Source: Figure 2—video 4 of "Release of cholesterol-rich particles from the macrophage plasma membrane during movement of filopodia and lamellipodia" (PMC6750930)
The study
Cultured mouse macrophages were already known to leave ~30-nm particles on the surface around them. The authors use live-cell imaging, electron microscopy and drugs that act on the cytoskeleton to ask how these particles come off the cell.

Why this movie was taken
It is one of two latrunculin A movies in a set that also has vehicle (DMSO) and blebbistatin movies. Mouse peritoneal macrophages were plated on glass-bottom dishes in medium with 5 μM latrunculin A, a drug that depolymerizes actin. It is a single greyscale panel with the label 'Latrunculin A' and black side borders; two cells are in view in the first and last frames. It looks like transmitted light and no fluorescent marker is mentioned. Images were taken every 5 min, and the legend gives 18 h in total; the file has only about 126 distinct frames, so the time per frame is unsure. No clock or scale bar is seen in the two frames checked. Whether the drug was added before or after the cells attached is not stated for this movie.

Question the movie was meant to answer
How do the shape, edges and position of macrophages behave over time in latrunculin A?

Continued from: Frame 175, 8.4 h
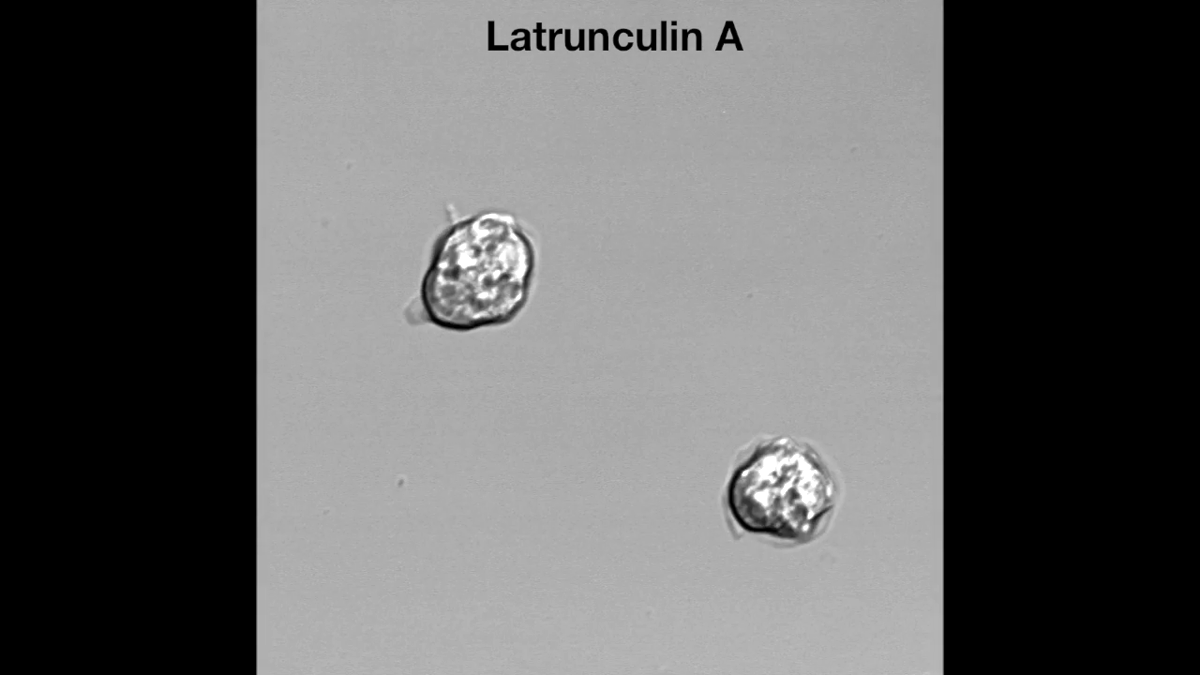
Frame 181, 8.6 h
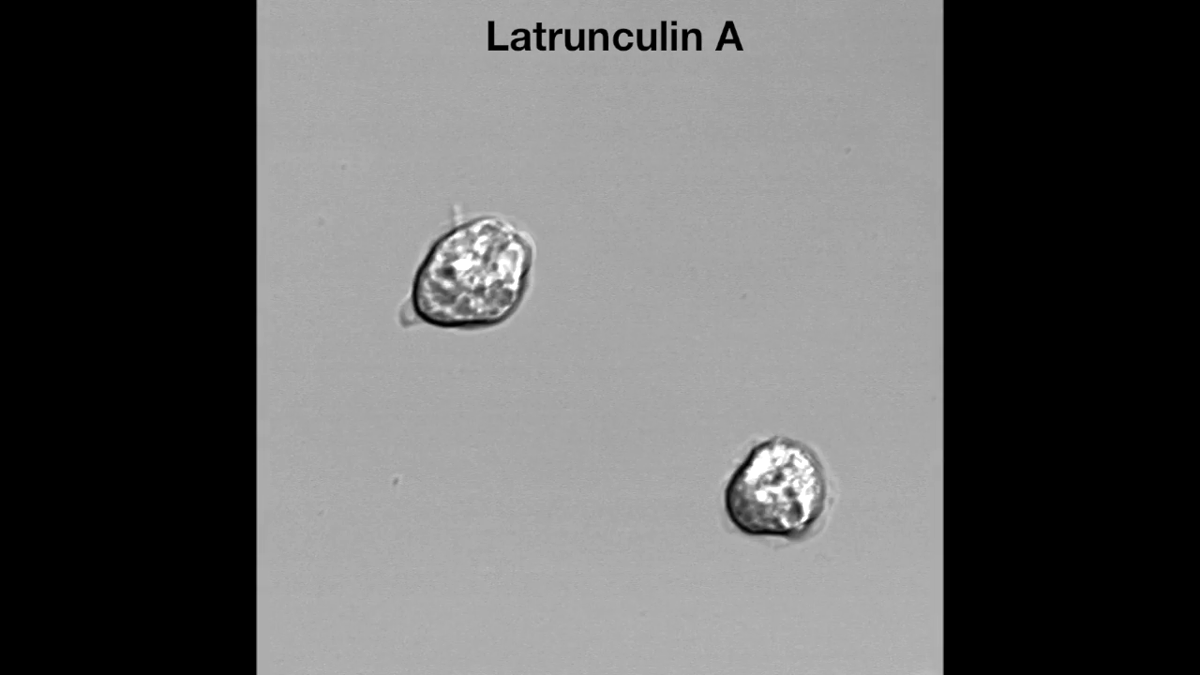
The lower macrophage keeps its clear fringe but draws part of it in. Its crease has filled in by 8.5 h, while the fringe still projects broadly around the underside and far flank. By 8.6 h the fringe is narrower and fainter along the underside, yet it remains on the far flank and in traces elsewhere, so the loss is partial. Residual cortex probably pulled in shallow blebs, or a weakly supported skirt peeled back from the glass; a small focus change could exaggerate the loss.

The upper macrophage shortens and broadens slightly without travelling relative to the debris, and a pale blister rises again on its upper far flank. Its upper process continues along the top margin, base and tip together, while its interior and long axis keep turning the same way. That favours slow rotation of the whole cell over pivoting of the process about a fixed base. The lower process bends but does not turn with the cell and its tip shifts little, so it probably still holds the glass.

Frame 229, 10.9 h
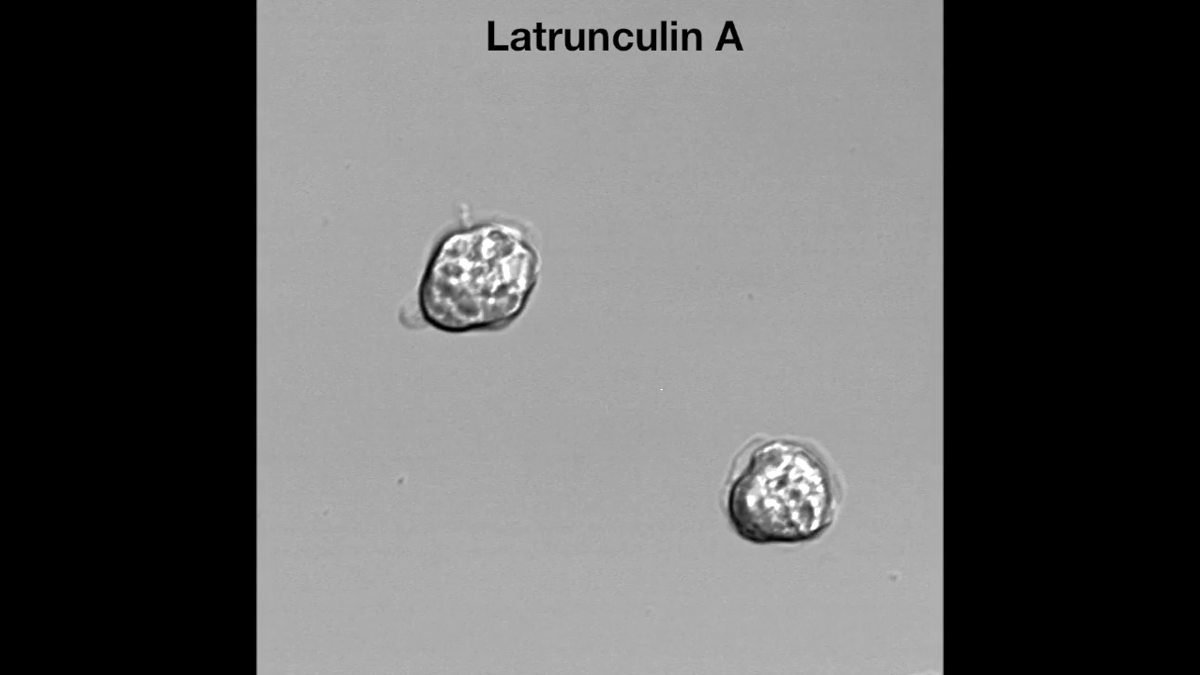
The lower macrophage keeps its clear, granule-poor fringe while its body reshapes inside it and stays in place relative to the debris. An underside cleft is strong at 9.0 h, nearly smooth at 9.8 h, notched again at 9.9 h and at intervals to 10.8 h, then flattened by 10.9 h, so slow local constriction, probably by residual actomyosin, continues. The fringe varies in width but does not disappear; it surrounds much of the cell by 9.8 h and stands out over the top and both flanks at 10.9 h. Its persistence favours a weakly supported membrane skirt over blebs that come and go. It still does not draw the granular body outward as productive spreading would.

The upper macrophage becomes blockier without crawling, and from about 9 h it too carries a clear rim over its far shoulder. Its rotation slows almost to a stop: the upper process stands upright by about 10.3 h and has begun to lean back by 10.9 h. The lower process remains a rounded, pale lobe on a narrower base, probably a membrane-bounded extension swollen with fluid; this supports a bleb-like protrusion over a taut tether, though it stays near the same spot and may still be anchored.

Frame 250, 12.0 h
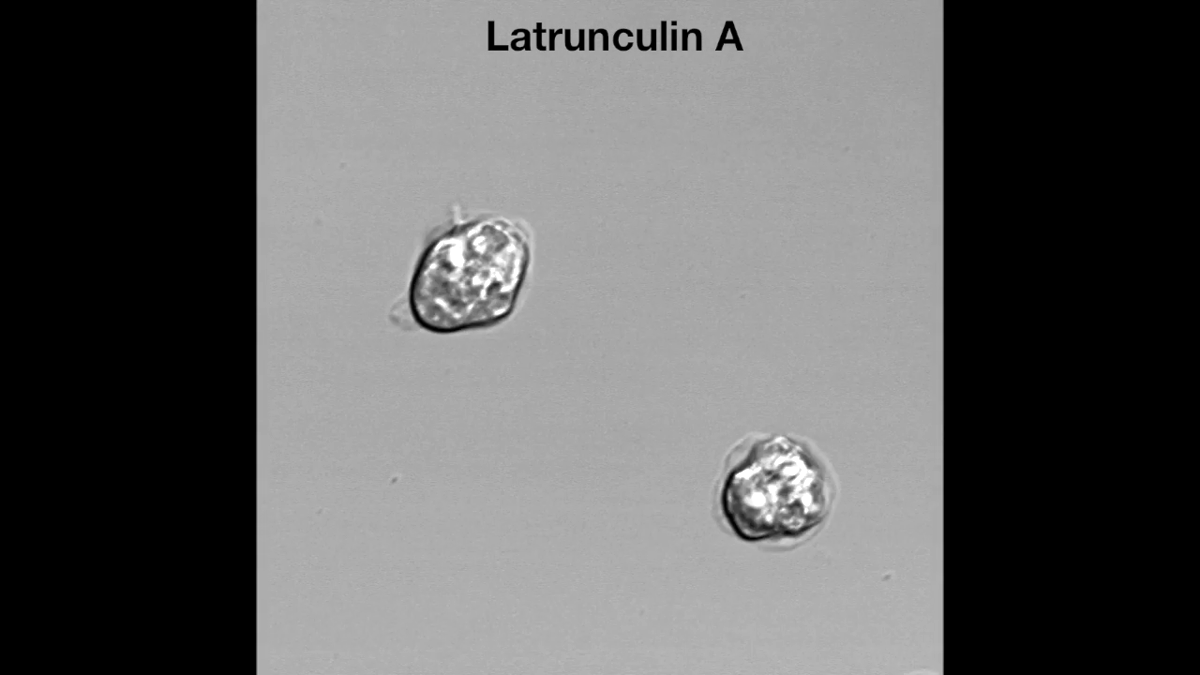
The lower macrophage's clear, granule-poor fringe now nearly encircles it while the granular body reshapes inside. The fringe closes around the underside by 11.1 h, bulges out as a loose flap on the near flank at 11.5-11.6 h, and surrounds almost the whole cell at 12.0 h. Meanwhile, the body pinches at its upper shoulder, narrows into a lumpy top and folds along its underside from about 11.3 h. The fringe's outline does not follow these folds closely, so a thin membrane skirt, perhaps held to the glass, now seems more likely than separate blebs coming and going. A broad blister detached from the cortex could look similar. Residual actomyosin probably constricts the thicker body above or inside it.

The upper macrophage becomes a slanted oval and keeps the pale rim along its far shoulder and flank. Its lower lobe narrows to a blunt point while the tip moves little relative to debris, consistent with partial deflation of a still-anchored extension. Its upper process swings back by some 15 degrees although the interior hardly turns, so it can slide along the surface on its own. Neither body travels, so marginal membrane remains deformable without producing crawling.

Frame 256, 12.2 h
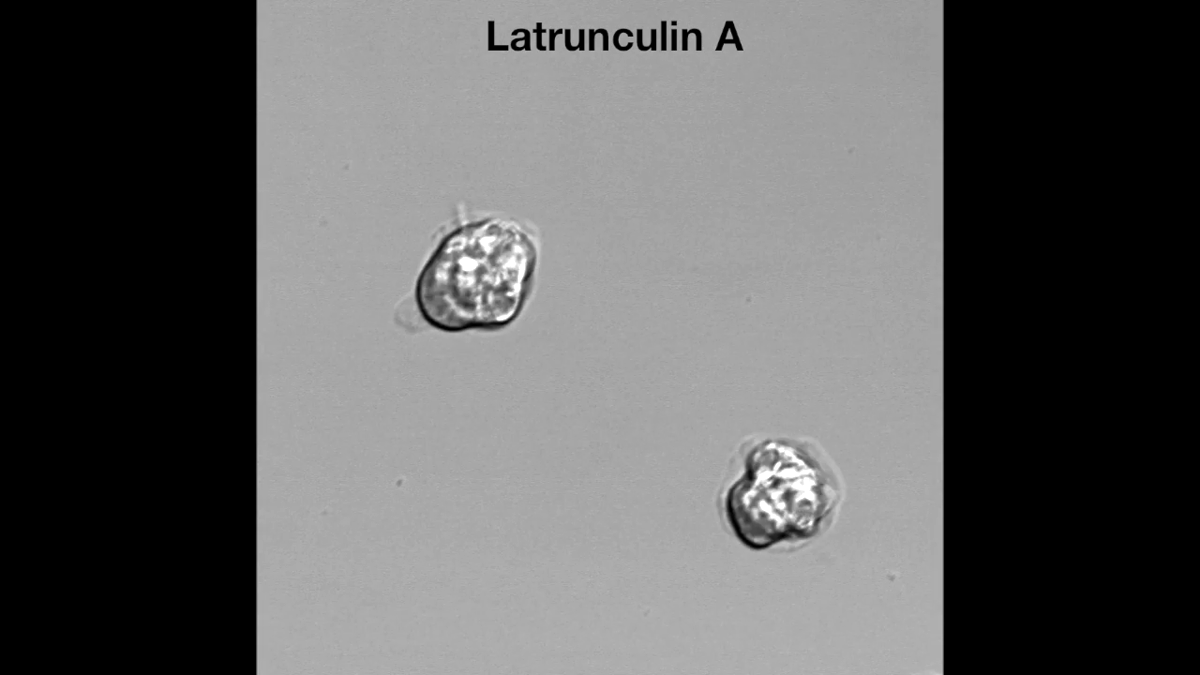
The lower macrophage constricts strongly within one interval while its membrane fringe stays in place. Its granular body is fairly compact at 12.1 h, but by 12.2 h a deep cleft cuts into the upper near flank and the underside fold has sharpened, leaving it nearly two-lobed. The fringe bridges the cleft instead of folding into it, which supports a skirt or detached membrane layer around a separately contracting body. A small peak in the fringe on the far flank may be a pleat or local tether. Residual actomyosin probably drives the pinch, though rolling could contribute.

The upper macrophage raises a clear, looped bleb at its far shoulder at 12.1 h that is much reduced by 12.2 h, showing that blebs still turn over quickly. Its lower extension becomes rounder, suggesting reinflation, with little tip movement. Its upper process leans aside and returns, so it remains mobile. Neither cell travels relative to the debris.

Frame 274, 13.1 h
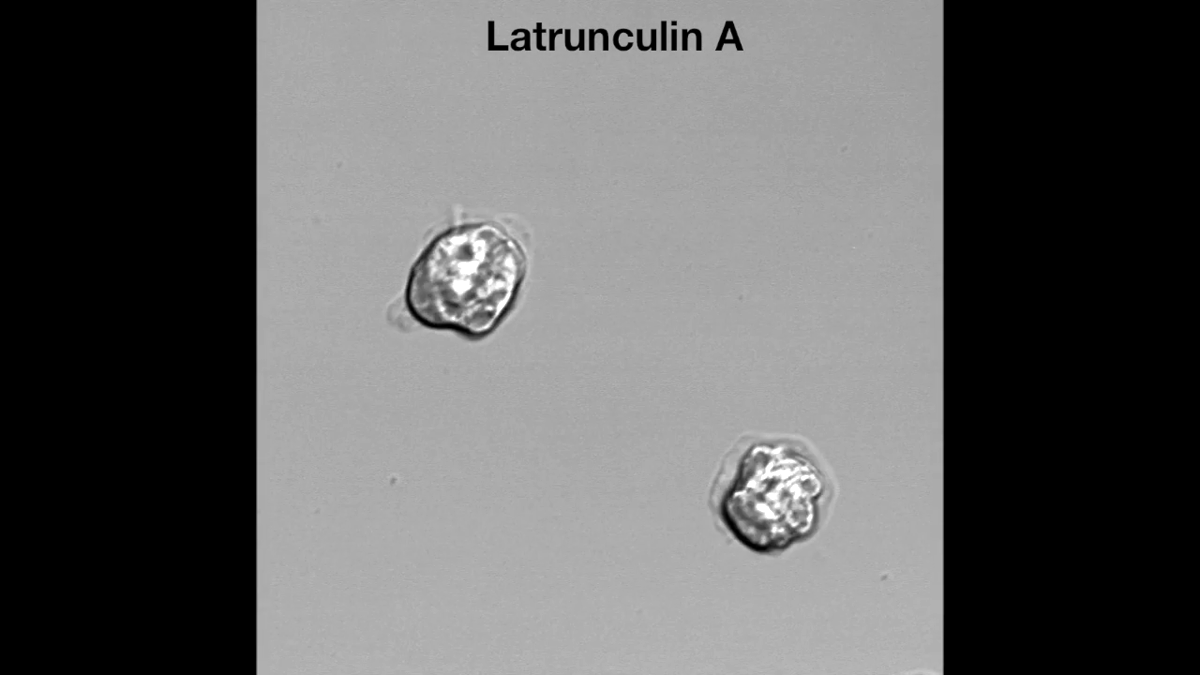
The lower macrophage moves from one large pinch to several small folds, so its contraction seems to become more scattered instead of completing a division into two lobes. The deep cleft noted at 12.2 h has largely opened by 12.4 h. An underside notch returns at 12.5 h, the body stays lumpy through 13.0 h, and small rounded lobes line the far flank at 13.1 h. Residual actomyosin patches probably tighten and relax in different places, although blebbing of the body surface could also make such lobes.

The fringe stays smooth across these folds and widens on the upper near flank by 13.1 h, while its earlier peak on the far flank is gone. That peak was therefore temporary, perhaps a pleat. The separation again favours a membrane skirt or broad blister over a fringe that follows the body.

The upper macrophage widens its own clear rim into a double outline over the top and far shoulder, so its membrane now also stands off the granular body. It gains a blunt bulge underneath. Its pale lower extension turns pointed at 12.5 h, rounds up, then becomes narrow and lumpy, with its tip nearly fixed against debris. Neither cell crawls.

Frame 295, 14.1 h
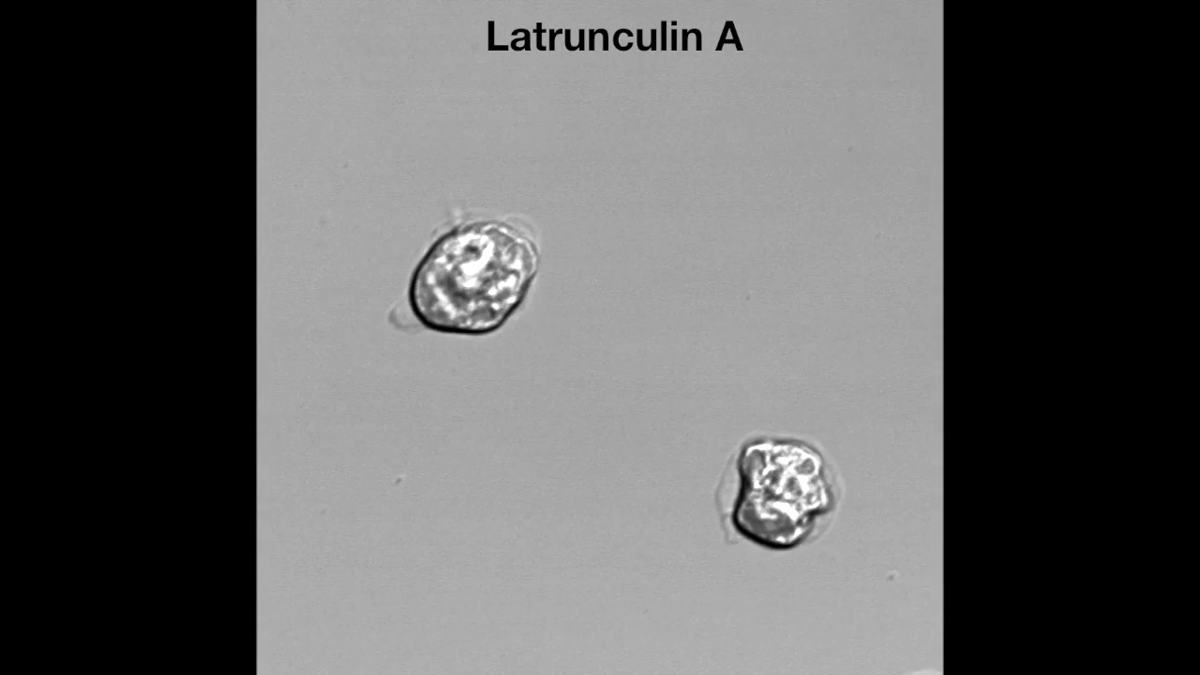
The lower macrophage gathers its scattered folds back into a broad constriction. The small far-flank lobes merge into a blockier outline by 13.6 h, then the near flank draws inward from 13.8 h, leaving a waist with a notch and pointed lobe opposite by 14.1 h. The scattered contraction I described was therefore only a phase; residual actomyosin probably tightened across the middle again, though rolling could contribute.

The fringe stays nearly fixed relative to the debris as the body reshapes inside it. The gap beside the waist widens, while the top of the body rises into the fringe and narrows it there. This favours a membrane skirt held to the glass over outward spreading.

The upper macrophage absorbs its underside bulge and becomes a smoother slanted oval. Its lower extension is again a clear loop with a nearly fixed tip, while the upper process still wavers. Pale fragments at 13.2 and 13.4 h leave without visible uptake, and neither macrophage crawls.

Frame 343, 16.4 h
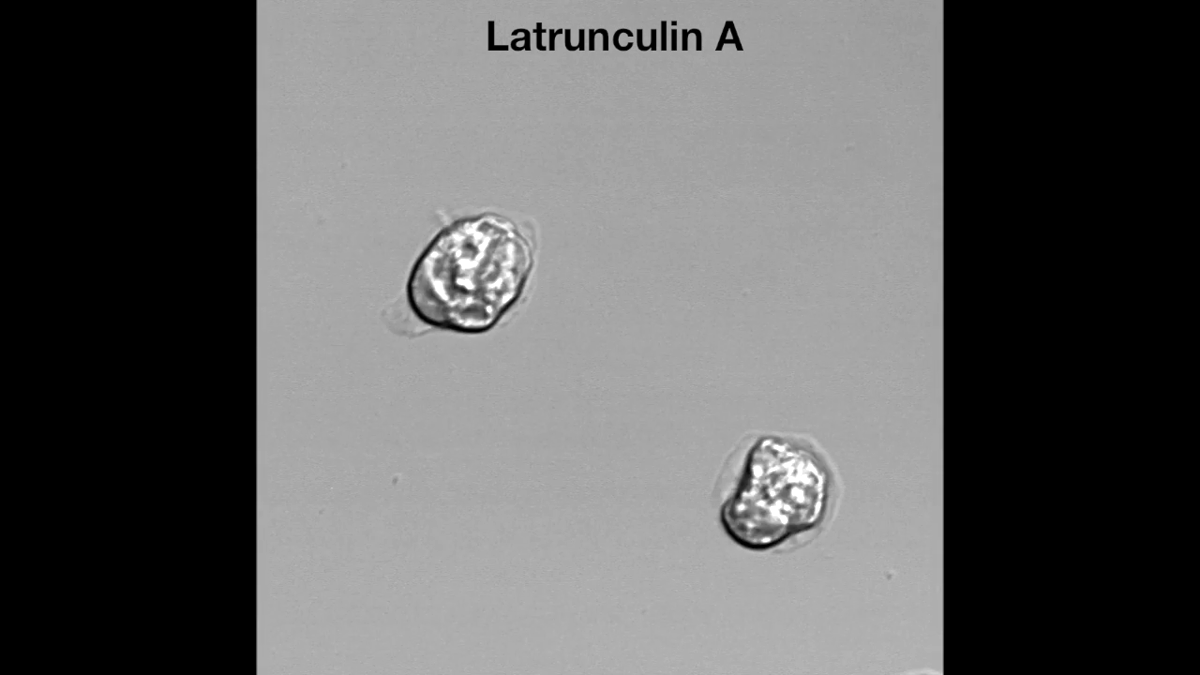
The upper macrophage's membrane stays separated from its body, as in the lower cell, and the fringe takes on an angular outline. A broad, clear rim already stands over the top and far shoulder at 14.5-14.7 h. The cell's underside gains a shallow crease by 15.3 h, and at 16.0 h the granular body becomes lumpy and pulls inward, sharpening the corner of the fringe. The body has rounded up again by 16.4 h, but the rim remains. Residual actomyosin probably shrank the body inside a membrane skirt pinned to the glass, although detached blisters could look similar. Its lower extension balloons at 16.0 h and then becomes a broader, flatter flap. The tip shifts only slightly outward relative to debris, so the widening probably reflects fluid entry or membrane slackening rather than a lamella driven by actin.

The lower macrophage's waist eases at 14.9 h, returns, and leaves the body bean-shaped, with one lobe pressed out to the fringe's edge. The fringe stays almost fixed, again favouring a held skirt. After some 16 h, both cells still deform without crawling.

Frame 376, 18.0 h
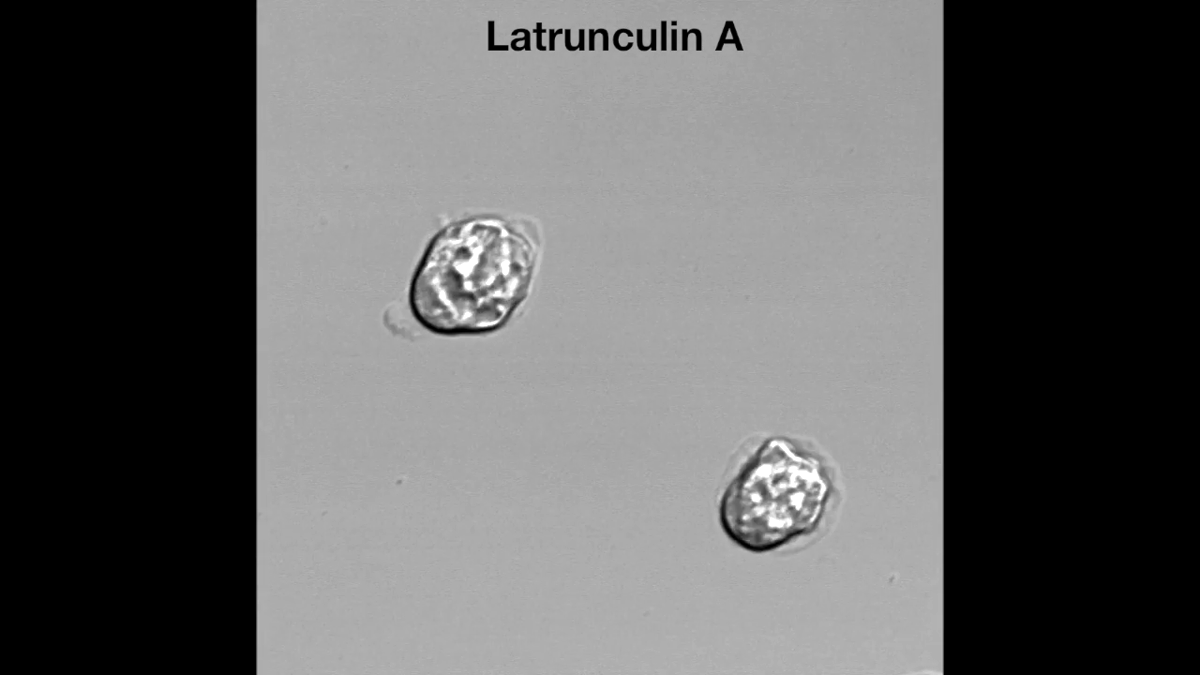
The macrophages end the recording still contracting and relaxing in place, so latrunculin has left their bodies deformable without any visible lamella-driven spreading or crawling. The lower cell draws its protruding near-side lobe inward by 16.7 h, opening a gap inside the fringe, then tapers toward the top. A near-flank notch forms at 17.8 h and smooths by 18.0 h, when the body again reaches the fringe's edge. The fringe hardly moves, which further favours a skirt held to the glass around a body squeezed by residual actomyosin, though rolling could contribute.

The upper cell folds its underside at 16.7-16.9 h and again at 17.7-17.8 h, smoothing out after each. Its angular far-shoulder fringe persists throughout, so it too probably has pinned membrane. Its lower flap shrinks to a rounded lobe near the same place, suggesting fluid loss or membrane retrieval.

This continued reshaping argues against simply dead, inert cells. Its effect on particle release cannot be judged here, because the particles are unresolved and the vehicle movie is needed for comparison.

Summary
Macrophages normally spread and crawl by polymerizing actin at their edges, gripping the surface through adhesions and drawing in the rear with myosin II. Latrunculin A binds actin monomers and starves that machinery. Both macrophages stayed compact for 18 h, with no lamella and only about a tenth of a cell width of net shift relative to debris, yet they were never still. The lower cell pinched and relaxed repeatedly, most clearly at 2.8, 4.8, 12.2 and 14.1 h, and blebs came and went on both cells. Residual actomyosin probably squeezed the bodies while pressure lifted weakly supported membrane. Turning also contributed: the upper cell rotated in place by about 30 degrees between 7.5 and 9.2 h.

Membrane gradually separated from the granular bodies. The lower cell's clear fringe grew on the far flank, was plain by 4.8 h, ringed much of the cell by 8.4 h and persisted to the end. The upper cell carried a lasting rim from about 9 h, which became angular by 14.5 h. The granular bodies changed little in area while the total outlines widened by about 25-30%. The upper cell's thin process, present by 2.4 h, became a two-edged finger by about 4 h and later a rounded lobe. A lobed cluster at 4.2 h probably drifted through.

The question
In latrunculin A, the macrophages stay rounded and in place, while their bodies deform and their edges bleb and form thin, clear fringes. Neither forms an advancing lamella or crawls: against debris, both occupy nearly the same positions at 0.0, 8.4 and 18.0 h. Shape change is clearest at 4.2 and 12.2 h, and the separated fringe at 12.2 and 18.0 h.

The movie answers the descriptive question clearly for these two cells, and the companion movies support a drug effect. In a vehicle movie, one macrophage elongates from a rounded start and another extends broad protrusions and moves more than a body width. In the other latrunculin movie, both cells stay rounded in place and one grows a similar fringe. Drug timing is unstated, actin loss was not measured, and particle release cannot be seen. The clip holds 126 separate images, which at the stated 5-min spacing would cover 10.4 h, so the times here may be stretched by up to 1.7-fold. At either spacing, fast blebs are missed: in other cells they grow in 10-30 s and retract over 1-2 min [PMC4632591].

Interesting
1. The lower cell's fringe stays nearly fixed while its body pinches inside it: from 12.2 to 18.0 h its outline varies less than half as much as the body's. It could be a membrane skirt held to the glass without normal cortex; I am moderately confident, as a broad blister could look similar. Its slow growth might also be weak residual spreading, or the drug losing strength. Membrane and F-actin labels with confocal or TIRF imaging, and fresh drug partway through, would distinguish them.

2. Slow constrictions continue for 18 h, suggesting that some contractile actomyosin survives 5 μM latrunculin. I am moderately confident that the cells contract, but less sure of the cause. Labelled myosin II and F-actin, plus added blebbistatin or a higher latrunculin dose, would test this; z-stacks would exclude rolling.

3. The upper cell's thin process becomes a rounded lobe and does not turn when the cell rotates, although its tip creeps outward by about a fifth of a cell width (4.2, 12.2 and 18.0 h). It may be a weakly anchored extension that swells with fluid. I am fairly sure of the shape change and unsure of the mechanism. Tubulin and membrane labels, nocodazole and osmotic shifts would separate microtubule support from swelling.

